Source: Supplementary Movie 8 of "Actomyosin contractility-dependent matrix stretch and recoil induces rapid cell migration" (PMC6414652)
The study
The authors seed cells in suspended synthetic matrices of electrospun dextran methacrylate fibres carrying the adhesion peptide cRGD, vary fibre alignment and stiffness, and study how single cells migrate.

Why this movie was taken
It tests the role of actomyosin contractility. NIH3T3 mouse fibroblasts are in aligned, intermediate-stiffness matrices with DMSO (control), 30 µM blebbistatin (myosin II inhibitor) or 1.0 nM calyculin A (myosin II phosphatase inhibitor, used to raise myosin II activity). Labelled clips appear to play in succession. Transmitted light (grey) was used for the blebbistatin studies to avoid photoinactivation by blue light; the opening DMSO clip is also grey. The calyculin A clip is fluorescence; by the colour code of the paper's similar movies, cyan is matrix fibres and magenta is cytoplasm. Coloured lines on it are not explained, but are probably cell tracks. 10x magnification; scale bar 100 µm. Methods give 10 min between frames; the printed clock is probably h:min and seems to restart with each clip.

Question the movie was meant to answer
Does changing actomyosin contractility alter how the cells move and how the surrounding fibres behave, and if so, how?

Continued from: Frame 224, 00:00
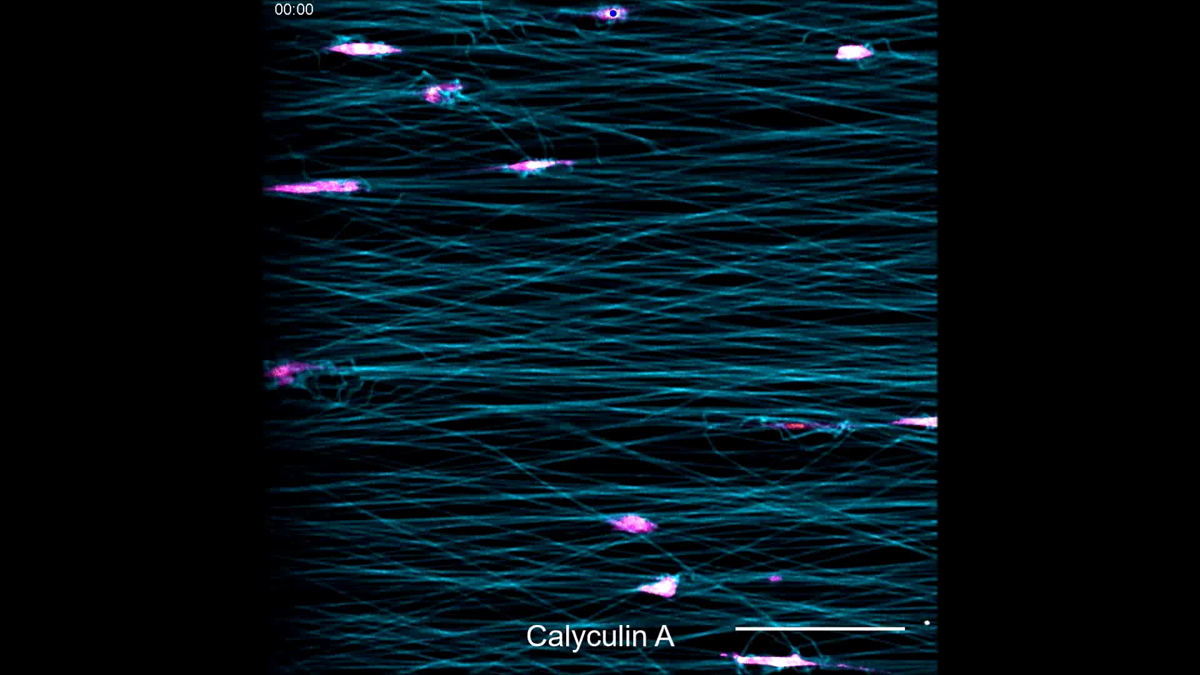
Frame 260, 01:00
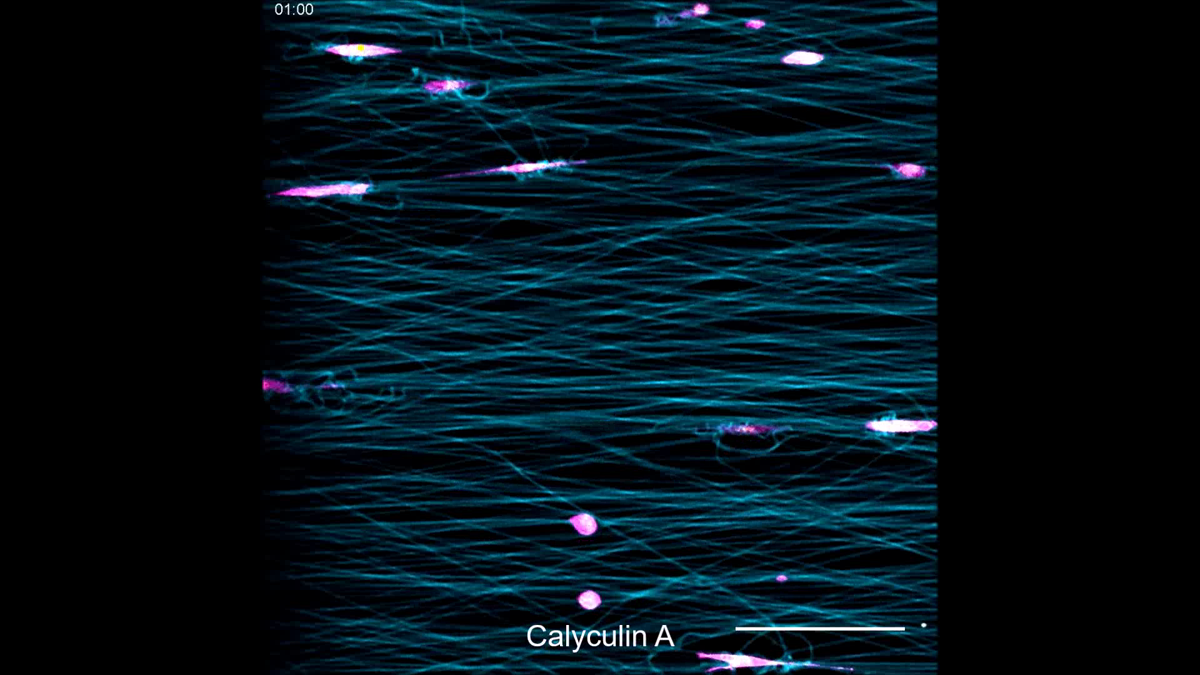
Under calyculin A the fibroblasts spring one after another, unlike the blebbistatin cells, as expected if active myosin II stores strain in the fibres. The top cell jumps about 30 µm by 00:10. The slender cell near the right edge first creeps about 18 µm toward the curls at one end, then snaps back about 33 µm by 00:30 as those curls disappear. Fibres on its two sides recoil about 2 to 7 µm in opposite directions, away from each other, which fits failed grip at one end. By 01:00 it is gathering its loop again, probably reloading.

The bright lower cell jumps about 23 µm by 00:40, leaving the curled tuft of its trailing end behind. The tuft relaxes by 00:50 while the cell rounds up. Its upper neighbour also shifts about 15 µm and rounds, so release probably costs adhesion.

Cells also seem to leave cytoplasm behind. By 01:00 the top cell is a round body drawn back by a thin bridge to a curled tuft, with another round body of unclear origin ahead of it, and the left-edge cell's thinned tail leaves a bright patch among its curls. Adhesions there may outlast the tail itself. Several upper-left cells keep their curls and barely travel. Whether springs exceed DMSO is still unclear.

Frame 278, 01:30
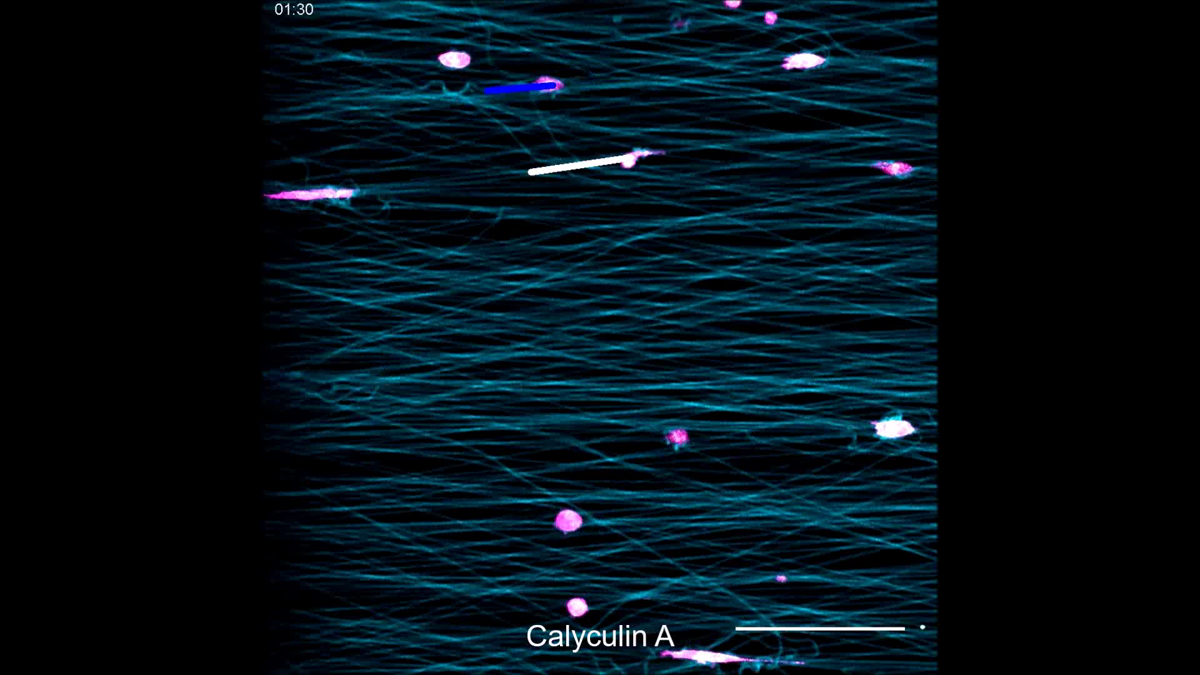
The calyculin A-treated fibroblasts are discharging in quick succession. The bright spindle at the upper left springs about 46 µm by 01:10 and shortens to an oval; fibres ahead shift up to about 11 µm with it, and its curl-bearing neighbour moves about 20 µm the same way. The slender cell near the right edge then springs a second time, about 40 µm by 01:20, in the same direction as its 00:30 jump, losing its loops and rounding. One cell can therefore reload and release again within 50 min.

By 01:30 two more go together. The curl-bearing cell jumps about 39 µm, leaving relaxing curls behind, and the spindle below it about 58 µm. Its long tail is gone, which fits rear detachment under high tension. Oblique strands linked these two cells, so one release may have triggered the other, though coincidence is possible.

Trailing fibres can also keep cytoplasm: a fragment stays on the top cell's tuft, while the left-edge cell's tail beads among its curls, then disappears with the cell as the curls slacken. The two rounded lower cells only drift 7 to 10 µm without respreading.

The largest jump exceeds the roughly 43 µm seen here in DMSO. But untreated cells in the paper's Supplementary Movie 1 spring about 64 and 100 µm in one step, so length alone does not show more stored strain.

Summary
NIH3T3 fibroblasts grip cRGD on suspended fibres through integrins, and actomyosin pulls those fibres as cells protrude along them. When grip fails, stretched fibres can recoil and carry the cell.

Under DMSO, fibres moved toward cells from the first step, typically 1–3 µm per 10 min, before the cells moved. The cell near the right edge then moved about 20 µm with its mesh at 00:50 and about 43 µm by 01:00. It averaged roughly 0.8 µm/min to 02:50. The upper-left cell lost grip at 01:10, as fibres beside it recoiled about 10 µm, sprang back and rounded by 01:20, then respread and pulled again. The lower-left cell drew fibres in for hours, then jumped about 30 µm at 02:50; fibres ahead recoiled with it and fibres behind went the other way. Other control cells crept or stayed put.

Under blebbistatin, spread cells crawled to 03:00 in small steps, up to about 0.6 µm/min, with the body following the front. The mesh hardly moved, generally within about 0.3 µm per step. One sphere travelled farther, probably with weak grip.

Under calyculin A, cells gathered curled fibres and sprang by 23–33 µm up to 00:40 and about 39–58 µm between 01:10 and 01:30. One cell sprang twice, 50 min apart. Several rounded afterward, and some left cytoplasm on their trailing fibres.

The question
Partly answered. Changing contractility appears to switch how cells move and whether fibres move at all. With myosin II active, some cells alternate slow fibre loading with sudden recoil (DMSO 00:00–01:20 and 02:50; calyculin A 00:10–01:30). With blebbistatin, both loading and recoil are missing over 3 h by the same fibre measurement, yet crawling continues (01:00–03:00). So strong contractility seems necessary for the springs but not for all migration.

Whether calyculin A exceeds DMSO is not settled. Seven tracked springs among about 12 cells in 1.5 h, against three tracked (about five steps of 20 µm or more) among five cells in 3 h, is roughly 0.4 versus 0.2–0.3 per cell-hour, too few to separate. Its longest jump, 58 µm, beats this DMSO clip but not untreated cells in the paper's Supplementary Movie 1, which jump about 64 and 100 µm in one step. Each condition has one field, imaging differs, and calyculin A affects other phosphoproteins. Force and adhesion failure were not measured.

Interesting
1. Cells are coupled through the mesh, and one release may trigger another. In DMSO, the right-edge cell's release (00:50–01:00) shifted the mesh by several micrometres most of the way to the upper-left cell, which released at 01:10. Under calyculin A, one spring went with a 20 µm shift of a neighbour (01:10), and two cells joined by oblique strands sprang together by 01:30. The transmitted movement is clear; triggering is a guess. Recoil takes about a second in the paper's Supplementary Movie 3, so fast imaging, and laser cutting of a shared strand, would test it.

2. Recoil often leaves cells round, and trailing fibres can keep pieces of cell. The upper-left DMSO cell was pulling fibres again from about 02:20, an hour later, whereas two calyculin A-treated cells had not respread by 01:30. Cytoplasm stayed on a curled tuft after the top cell left it, as if adhesions outlast the tail; drug damage could contribute. Rounding is clear, impaired recovery tentative. Paxillin imaging with a viability dye, over longer times and graded doses, would test this.

3. Under blebbistatin, a cell body caught up with a nearly stationary front (01:10–01:30). Adhesion turnover or residual myosin II could retract the rear. I am fairly sure of the movement, not the mechanism. Myosin IIA/IIB depletion, or slowing adhesion turnover by FAK inhibition, could separate them.

